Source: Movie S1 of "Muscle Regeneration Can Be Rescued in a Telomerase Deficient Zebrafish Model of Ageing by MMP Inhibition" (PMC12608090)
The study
The authors injure the trunk muscle (myotome) of living zebrafish larvae with a sharpened tungsten needle and film muscle stem cells (muSCs) during repair. They compare wild-type larvae with telomerase-deficient tert mutants, used as a model of accelerated ageing, and test treatments in the mutants.

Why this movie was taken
It is the wild-type example for the comparison with tert mutants. The larva carries pax7a:egfp, which labels muSCs and cells derived from them (shown white on black). It was anaesthetised and mounted in agarose. Frames are maximum intensity projections, drift-corrected and manually cropped; the slanted imaged area is presumably the injured myotome, and the injury site is not marked. The printed clock gives hours:minutes post injury (hpi), from 06:40 to 25:25, about 25 min per frame judging from 46 frames (the methods say images were taken every 15 min). Scale bar 50 µm.

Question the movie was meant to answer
How do the position, shape and movement of GFP-labelled cells change over time in injured wild-type muscle?

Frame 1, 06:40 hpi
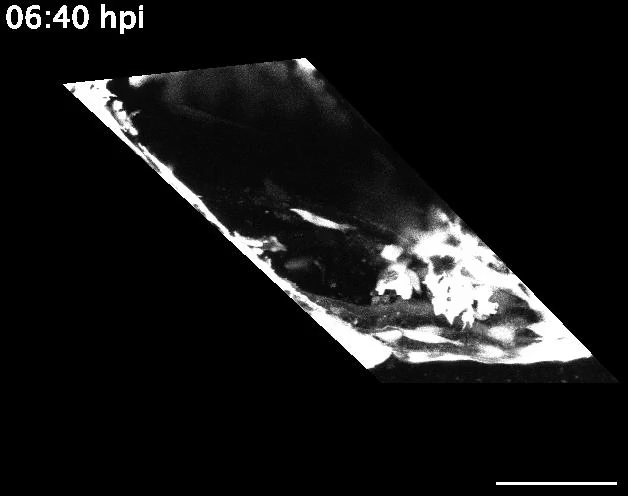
The myotome is a block of multinucleated fibres running between two slanted vertical myosepta. Its repair depends on muSCs, pax7a-expressing cells that in zebrafish larvae lie mostly along the myosepta and myotome edges. From other work, damage activates these cells: they extend processes, move into the wound, divide, and yield myoblasts that fuse with each other or with surviving fibres. Because eGFP is stable, it also marks descendants that have stopped expressing pax7a. The movie follows this recruitment with telomerase intact, as the reference for tert mutants.

At 06:40 hpi, labelled cells have barely entered the myotome interior. Most signal lies along one vertical myoseptum, where a few short projections point inward, and at one end of the block. One slender, tapered cell already lies deep in the muscle, its long axis running across the block between the myosepta, as expected of an activated muSC probably following fibres or their remaining matrix. Elongated cells and dimmer bands at the edge may be muSCs and fibres that inherited eGFP. The very bright, lobed, ragged-edged masses are probably xanthophores, which also express pax7a, although clustered muSCs cannot be excluded where signal saturates. The dark interior could be injured or intact muscle, since fibres are unlabelled.

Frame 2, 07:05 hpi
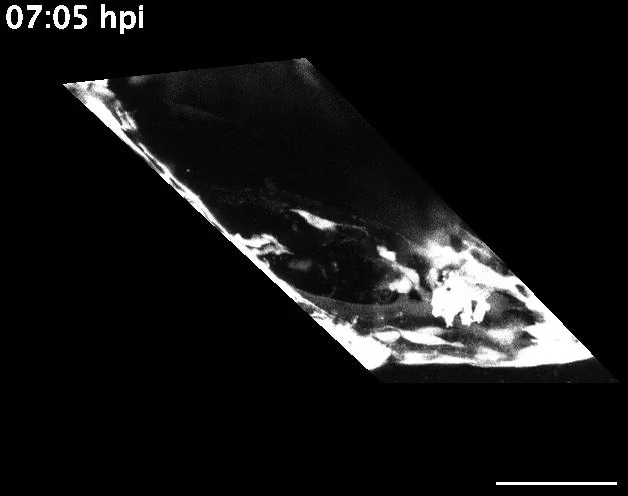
The muSCs are reaching into the muscle mainly by reshaping, with little net travel so far. The deep cell has stayed in place, but its body is shorter and thicker toward the far myoseptum, and a thin process from that end now extends several micrometres past its earlier tip. This fits an activated cell probing its surroundings, probably through actin-driven protrusion along a fibre or leftover matrix, before any move of the cell body. At the near myoseptum, the inward projection has become more pointed and reaches slightly deeper, which probably marks a muSC starting to leave its niche.

Near the opposite edge, the smaller ragged mass has lost most of its lobes, and slender labelled cells and fine strands now show there. A xanthophore may have retracted, or muSCs may have rearranged; but haze also fell across the block, so a shift in imaged depth could have unmasked cells already present. No division or fusion is evident.

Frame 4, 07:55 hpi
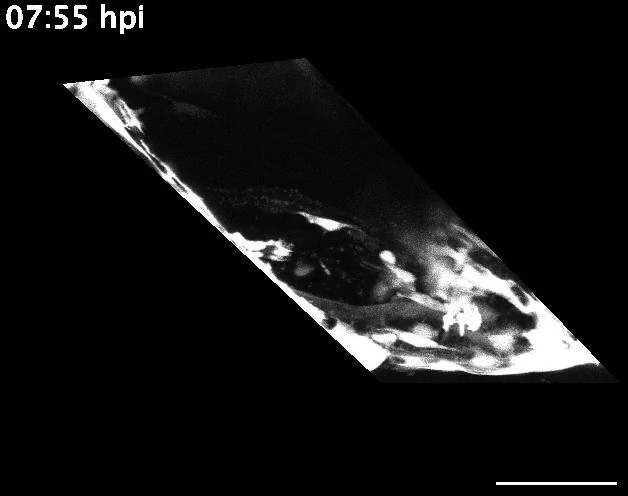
The deep muSC has not yet clearly begun to travel. Its body has shifted only about 2–3 µm toward the far myoseptum in 50 min, and the anchored cell at the near myoseptum, a dim oval cell between them and the muscle edge at the end of the block have shifted by similar distances, so movement of the tissue explains most of this. The thin process it had extended is now faint, so its first probe has not yet been followed by a body move. At the near myoseptum, the projection has thickened and its end has become blunt and ragged without reaching deeper, so my suggestion that this cell was leaving its niche is not yet borne out.

Toward the far side, the lobed mass has shrunk sharply, mostly in the last 25 min, which fits a xanthophore contracting or withdrawing its lobes. An elongated labelled cell now shows beside it, probably unmasked rather than newly arrived. Its neighbour at the muscle interior has a rounded end, which could reflect retraction or preparation for mitosis, but no division is visible.

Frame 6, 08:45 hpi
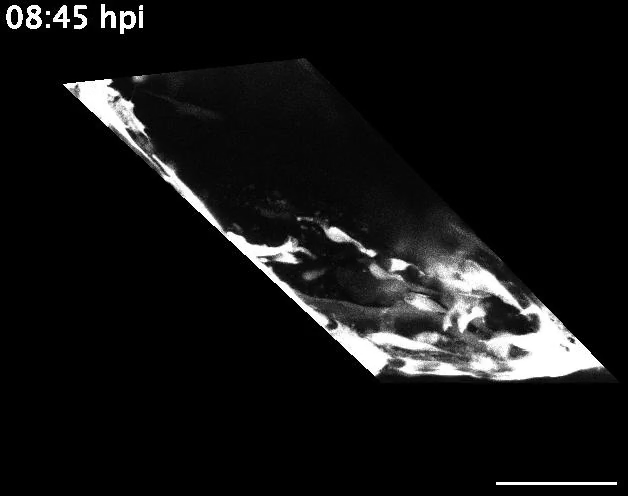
The deep muSC is extending its front more than it is moving its body. By 08:20 its leading process had lengthened into a long taper that nearly met the neighbouring cell. By 08:45 the process is thicker, swollen at the tip and separated from that neighbour by about 5 µm, so any contact was brief and there is no sign of fusion. Its body is displaced about 7 µm, but nearby cells shifted several micrometres the same way, so much of this may be tissue movement.

The neighbour's rounded end became angular by 08:20, while a thin, wavy process appeared beside it. An oval labelled body with a tail now lies there; a second cell probably moved along this path or came into view, since I see no mitosis.

At the near myoseptum, the projection now forks and reaches deeper, reviving the idea that a muSC is leaving its niche, although its base remains attached. The lobed mass spread slightly, then collapsed to curved arms, fitting a xanthophore's mobile lobes.

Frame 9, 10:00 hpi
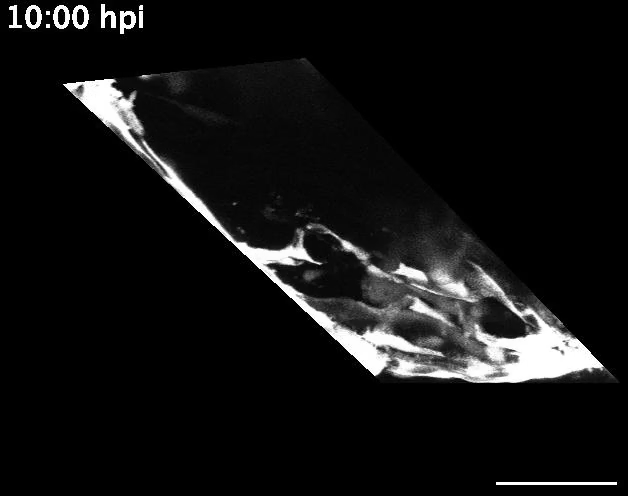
The deep muSC has changed from a compact body with processes into a stretched strand, without clear net migration. By 09:10 hpi its rear had pulled in by roughly 17 µm toward the far myoseptum, leaving beaded fragments around small rounded dark spaces, so part of its trailing process may have broken up or become very thin. The body then flattened by 09:35, and by 10:00 labelled material again reaches back near the starting point as a thin, dimmer strand. Its front now lines up with a fine labelled strand reaching the far neighbours, either a long process or a fibre edge.

At the near myoseptum, the still-anchored cell has raised one fork branch, which meets or overlaps the deep cell's arched rear. Together they curve around an unlabelled rounded space about 15 µm wide, perhaps a fibre stump, macrophage or fluid pocket. Projection overlap could mimic contact, and fusion is not shown.

Below the strand, a dim, blunt-ended profile has become distinct; it may be a damaged fibre carrying inherited eGFP or an early myotube. The oval cell with a tail has become a tapered spindle, consistent with alignment along fibres. The lobed arms vanished by 09:35, fitting further xanthophore retraction.

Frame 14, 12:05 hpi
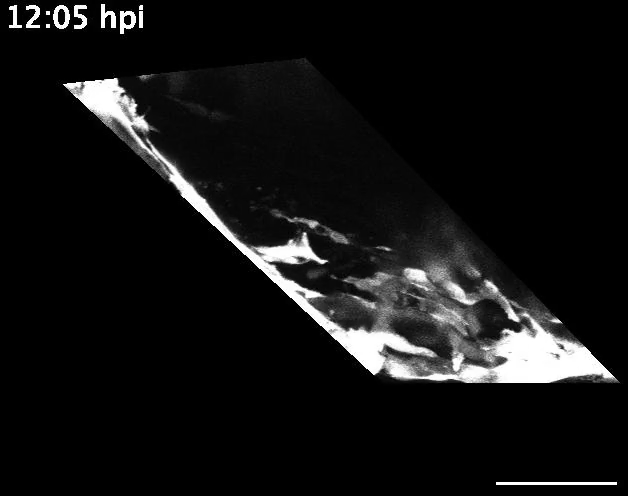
The deep muSC has let go of its forward reach and is now working back toward the near myoseptum. By 10:25 hpi its front had pulled away from the fine strand, which stayed behind with its own tip, so that strand was not this cell's process. The cell shortened, then re-extended backwards. Its rear now reaches roughly 14 µm closer to the near myoseptum, and its body is thin and perforated, with a detached fleck ahead. This fits an activated cell searching in both directions, though stress or fragmentation is possible. The anchored cell has separated from it, so their contact led to no visible fusion and the rounded space was only transiently enclosed.

The dim blunt profile has grown tapered fingers toward the near myoseptum and become streaked, favouring live elongating cells or an early myotube over a passive stump. The spindle beside it has faded into this band, through fusion, spreading or overlap. Above it, a muSC has stayed compact and rounded since 10:25 without dividing, making mitotic rounding unlikely.

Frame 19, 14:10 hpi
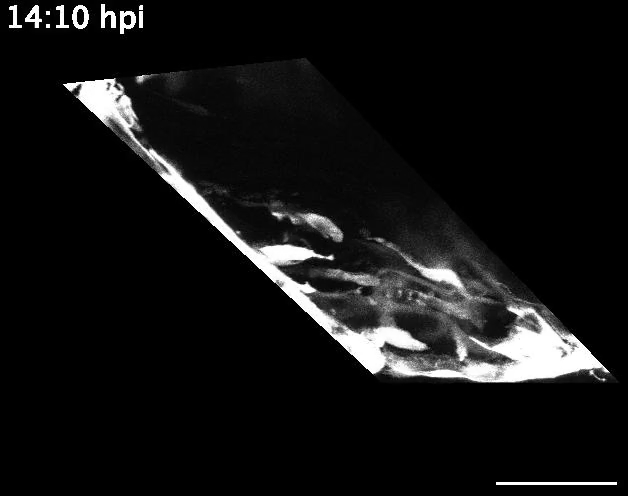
The muSCs are moving from branched searching toward shapes aligned with the fibre axis. The deep muSC, thin and perforated at 12:05, gradually refilled and by 14:10 is a thick, bright body with a tapered rear, which argues against the fragmentation I raised. Its main mass has gathered toward its far end, so the backward reach did not become migration. A faint strand now links its rear region to the near myoseptum, perhaps a trailing process or labelled fibre edge.

At the near myoseptum, the anchored cell lost its upright branch between 12:55 and 13:20, leaving a smooth spindle still attached at its base.

On the far side, the compact muSC and its neighbour became one continuous bright profile by 12:55, then a single spindle with a process about 25 µm long pointing toward the deep cell. Myoblast fusion is possible, but overlap or one cell moving away fits equally. The dim band's fingers now extend farther toward the near myoseptum in parallel streaks, supporting elongating myotubes or labelled fibres.

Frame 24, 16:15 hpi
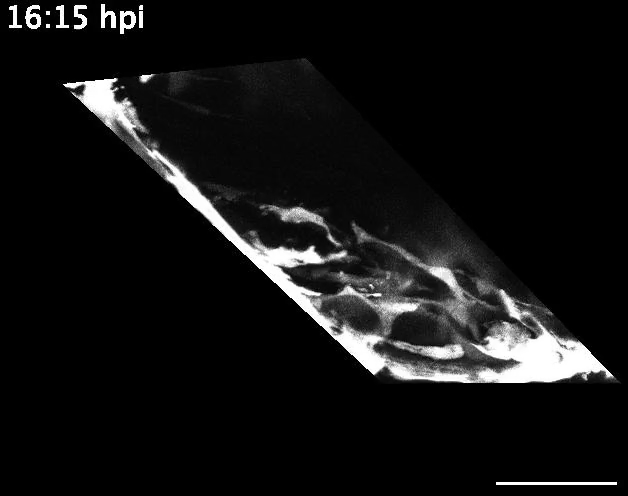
The muSCs are still remodelling, and one has probably divided. Near the lower end of the near myoseptum, a bright spindle shortened and rounded by 14:35. By 15:00 two abutting bodies lay there; one then stretched along the fibre axis to about 30 µm. The other stayed by the septum until 15:50, sending label up a short bar that crosses the fibre axis. By 16:15 that body had faded, and a bright compact muSC lay about 14 µm away at the top of the same bar. The second daughter has therefore probably moved up the bar, although another cell could have come into view. Rounding, splitting and dispersal fit mitosis, but chromatin is unlabelled and overlapping cells could separate similarly.

The deep muSC bunched up by 15:00, then stretched into an arch reaching toward the far spindle. That spindle's process faded, then re-extended with a broadened tip, leaving a gap of several micrometres: mutual approach, not fusion. The anchored cell became ragged and branched again.

The bar separates two dim, rounded spaces that were already recognisable hours earlier; bright cells now outline their upper and lower borders more sharply. Probably muSCs are spreading around damaged or surviving fibres. The parallel streaks above have blurred, weakening my myotube reading. Bright granules, present since about 13:00, persist there, perhaps eGFP-containing debris or vesicles.

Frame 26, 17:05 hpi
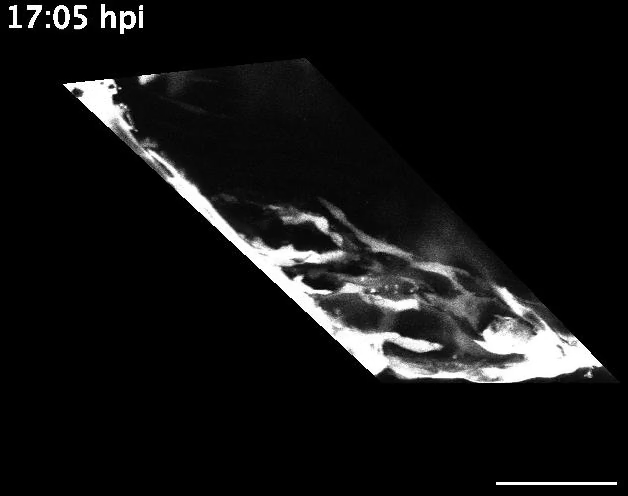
The far muSC is now advancing quickly toward the near myoseptum: its tapered front gained about 17 µm in 50 min at a fairly steady pace, and its thicker body followed. It passes close alongside the deep muSC's arch without merging, so the approach I described was not a prelude to visible fusion. Behind it, a dimmer profile now sits beyond a narrow waist. This suggests that the single spindle seen by 14:10 was two overlapping cells rather than fused myoblasts, although a cell stretching before it splits is possible.

The deep muSC's arch thickened by 16:40, met or overlapped the anchored cell's tip, then became thin and beaded, so together they again border the unlabelled space.

The presumed daughter spindle shortened by roughly 9 µm toward the septum, probably retracting its front rather than dispersing. The labelled sheets persist around the rounded spaces, favouring wrapping of stable structures such as fibres over transient fluid pockets.

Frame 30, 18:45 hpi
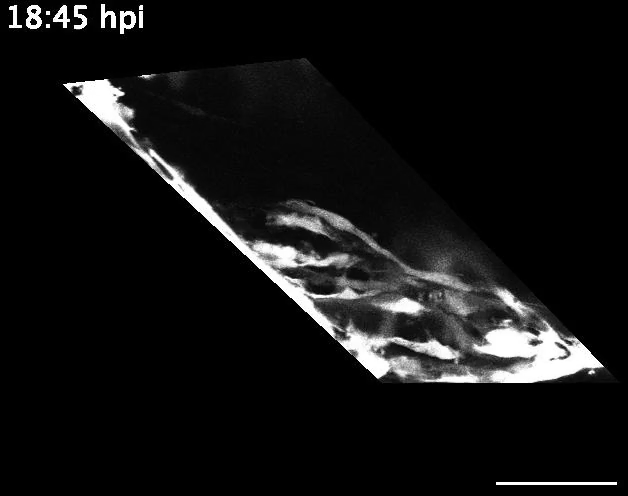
The far muSC is still travelling toward the near myoseptum, but now in stages. Its front gains only about 14 µm in 100 min, less than half the earlier pace, and curves over the deep muSC. Its thickest part, probably containing the nucleus, barely advances until 18:20, then jumps about 10 µm forward by 18:45: process first, nucleus later. The waist behind it persists while the rear profile straightens and tapers toward the far side. Together they span about 90 µm, as two cells in tandem or one continuous cell or early myotube; they have not separated.

The deep muSC thinned to a thread against the anchored cell at 17:30, then withdrew, reopening the unlabelled space. It now lies as a short, thick spindle beside the incoming muSC. Parallel alignment often precedes myoblast fusion in other studies, but none is shown here.

The presumed daughter spindle has re-extended several micrometres inward, so its retraction was temporary. The lower rounded spaces persist, whereas the upper one has narrowed as the rear profile straightened, so not every space is a stable fibre.

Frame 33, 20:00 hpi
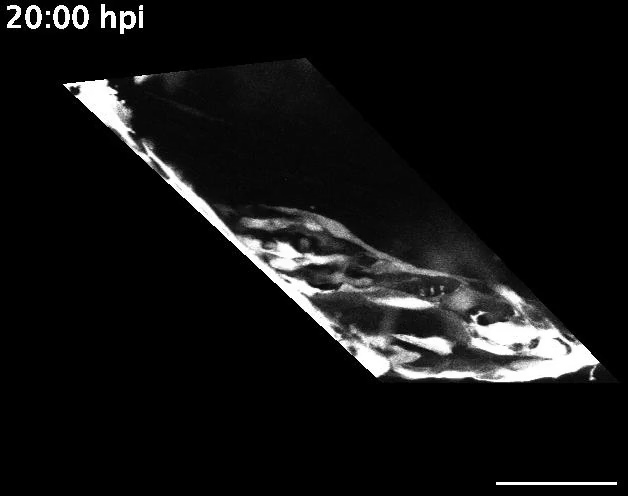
The deep muSC and the far muSC are now travelling in parallel toward the near myoseptum, still without visible fusion. After 19:10 the deep cell's end advances about 10 µm, its first sustained move in this direction since its earlier backward reach. The far muSC's front gains roughly 13 µm by 19:35, then thins and fades, while its thick part moves less: another extension ahead of the body. Behind it, the rear profile has slid forward beneath its tail, blurring the waist. That overlap favours two cells in tandem over one stretching myotube.

Between the labelled sheets, the compact bright muSC, possibly the presumed daughter's sister, stretches along the fibre axis from about 20 to 27 µm, consistent with fibre-guided elongation. At the lower near septum, a separate, dimmer rounded body becomes pointed inward and may be another muSC starting to extend.

A small dim round body persists from 19:10 in the space beside the anchored cell, perhaps a muSC fragment or a phagocyte holding eGFP debris. The saturated mass opens into ragged arms, again xanthophore-like.

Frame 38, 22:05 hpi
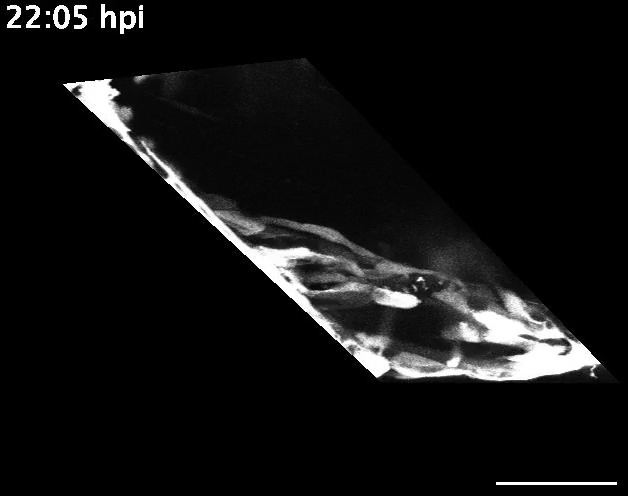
The muSCs are now parting and redistributing along the muscle. The deep muSC shortens as its rear comes forward, and it reaches the near myoseptum, while the far muSC hardly advances. Their parallel travel therefore ended in separation, with no visible fusion.

Lower down, the presumed daughter spindle moves the opposite way: its septum-side end withdraws steadily, roughly 23 µm in 125 min, until the cell overlaps the bright far-side cells. The dimmer body at the septum flattens into a spindle along the fibre axis. The compact muSC between the labelled sheets, possibly the daughter's sister, reverses its elongation, shortening from about 27 to 19 µm with a blunt far end. This could be retraction or early rounding; it has not divided.

A dimmer far-side body, lying in a dark ring beyond the granules, became smoothly round by 20:50, then irregular by 21:15. Mitosis is possible, but I cannot resolve two daughters. Nearby, the granule-containing compartment has become smaller and more vacuolated, so it is perhaps a phagocyte digesting eGFP debris rather than a fibre being wrapped.

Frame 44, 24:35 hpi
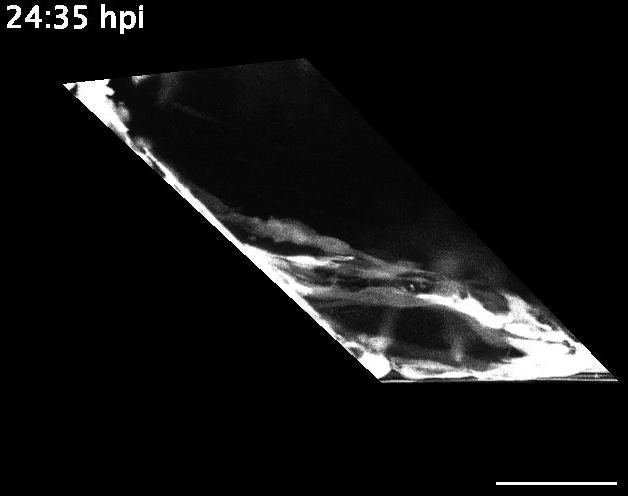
The compact muSC between the labelled sheets has disappeared in a way that suggests fusion, making it the best candidate for new muscle in the movie. To 22:55 hpi its bright body creeps about 5 µm toward the far side and sends a thin process to the cells there. By 23:20 the body has gone, and the dim band beside it is broader, fairly uniform and more strongly labelled along about 45 µm, staying brighter afterwards. Fusion would dilute eGFP into a larger shared cytoplasm this abruptly, and neighbours stay bright, arguing against bleaching. In other zebrafish wounds, loss of small bright cells likewise coincided with weakly labelled fibres (PMC4920144). However, a bright remnant remained on its process and the far-side cells gained area, so the muSC could have withdrawn that way and unmasked the band. From 23:45, a far-side cell extends along this band, perhaps using it as a guide.

Above, the separation I described has reversed: the far muSC and the deep muSC form one continuous, thicker profile by 23:20. Their similar brightness leaves fusion and overlap unresolved.

A bright far-side cell, probably the former daughter spindle, is compact and rounded by 22:30, then merges into an elongated profile without visible daughters; nothing supports mitosis. The granular compartment has shrunk and lost granules, consistent with debris clearance.

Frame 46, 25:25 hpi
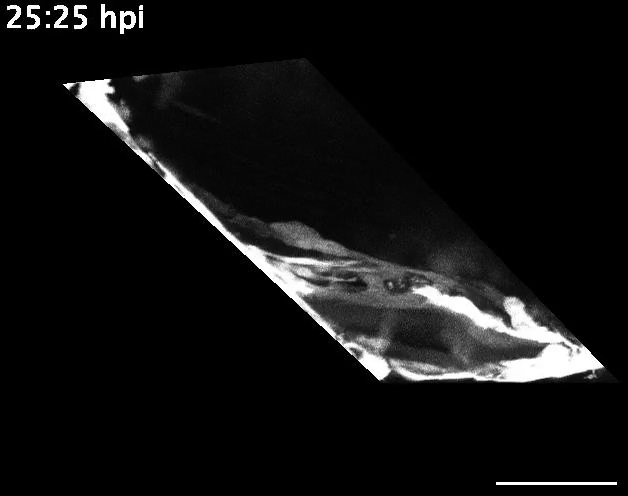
The new muscle candidate has held, and label has appeared in the muscle beside it. The band that may have absorbed the compact muSC keeps its even, dim eGFP, and no bright cell body reappears, which leans toward fusion. Between 25:00 and 25:25 hpi, weak label rose almost equally across the previously dark spaces on both sides of the crossing bar, over about 60 µm along the fibre axis. An even rise that runs past the bar fits one continuous fibre receiving diluted eGFP better than a cell front creeping in, but it is seen in a single frame and a thin spreading cell or slight depth change remains possible. In earlier work, fibres containing this eGFP were first detected much later, at 72 hpi after extensive injury (PMC4548158), so I stay cautious. A dim bridge also joins the band to the strands above, between two vacuole-like spaces.

The bright far-side cell hardly advances along the band, so the guided extension has paused. Its neighbour draws its ragged branches into one blunt club. The deep and far muSCs' shared profile becomes smoother and tapers into a long strand along the fibre axis, consistent with an early myotube but still not proof of fusion.

The granular compartment has re-expanded toward the near septum and again contains several granules, so my inference of debris clearance was premature. By about 25 hpi, labelled cells have become more fibre-aligned, but repair remains unfinished.

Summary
After injury, muSCs leave niches at the myotome edges, explore damaged tissue and supply myoblasts that fuse into fibres; this sequence is known from other work. Here, at 06:40 hpi, most labelled cells lined the edges and one muSC lay deep in the muscle. Until about 12:00 hpi, muSCs mainly extended, branched and retracted processes with little lasting travel, while the tissue itself shifted several micrometres. One cell near the septum probably divided around 14:35–15:00; one daughter stretched along the fibre axis, and the other probably moved about 14 µm to become a compact muSC by 16:15. Bright cells then outlined dim rounded spaces that had been visible since about 09:00. From 16:15 to 20:00, the far muSC advanced in steps, with its front leading its thicker body, and passed along the deep muSC. They separated by 22:05, then formed one profile by 23:20. The compact muSC disappeared between 22:55 and 23:20 as a neighbouring band brightened, making it the best fusion candidate. At 25:25, weak label also filled the dark spaces beside that band. Labelled material had become more fibre-aligned, but repair was unfinished.

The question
The movie answers this partly. GFP-labelled cells went from mostly edge-restricted (06:40) to a connected-looking network across part of the myotome (16:15), then to longer, more fibre-aligned profiles (20:00, 25:25). Shape changed continually between spindles, branches, arches and compact bodies. Movement was intermittent and reversible: the deep muSC searched both ways (08:45–14:10), whereas the far muSC made the clearest sustained advance (16:15–18:45). Earlier imaging found most migration toward an injury complete by 15 hpi (PMC10508982), so this advance is late by that standard. The movie shows these population changes well. Individual identities, division and fusion remain uncertain because cells overlap in projection, saturate and lack nuclear labels. Tissue shift in the first hours also inflates apparent cell travel. One wild-type larva cannot establish what differs in tert mutants.

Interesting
First, labelled cells stayed within one part of the myotome, with a fairly sharp border, while the rest stayed almost dark throughout. This may mark the boundary between wounded and intact fibres. Confidence in the pattern is high, but the cause is uncertain. Label fibres and dead cells, and compare different wound positions.

Second, a bright muSC vanished as an adjacent dim band brightened (22:55–23:20), the band persisted, and weak label then spread evenly along about 60 µm beside it (25:25). This could be fusion diluting eGFP. Confidence is low to moderate, because the muSC may have withdrawn along its process and the later spread is seen in one frame. Photoconvert single muSCs, add nuclear and membrane markers, and test fusion mutants such as jam2a or mymk.

Third, bright granules appeared between the labelled cells by about 13:00; granules in the same region later occupied a distinct compartment that shrank, re-expanded and still held them at 25:25. It could be a phagocyte, or a muSC taking up debris. Confidence is low, since a degenerating fibre fits too. Image with a macrophage reporter (mpeg1) and a lysosomal dye, then deplete macrophages; the study's macrophage-ablated movie, with one frame per 100 min, is too sparse to settle this.

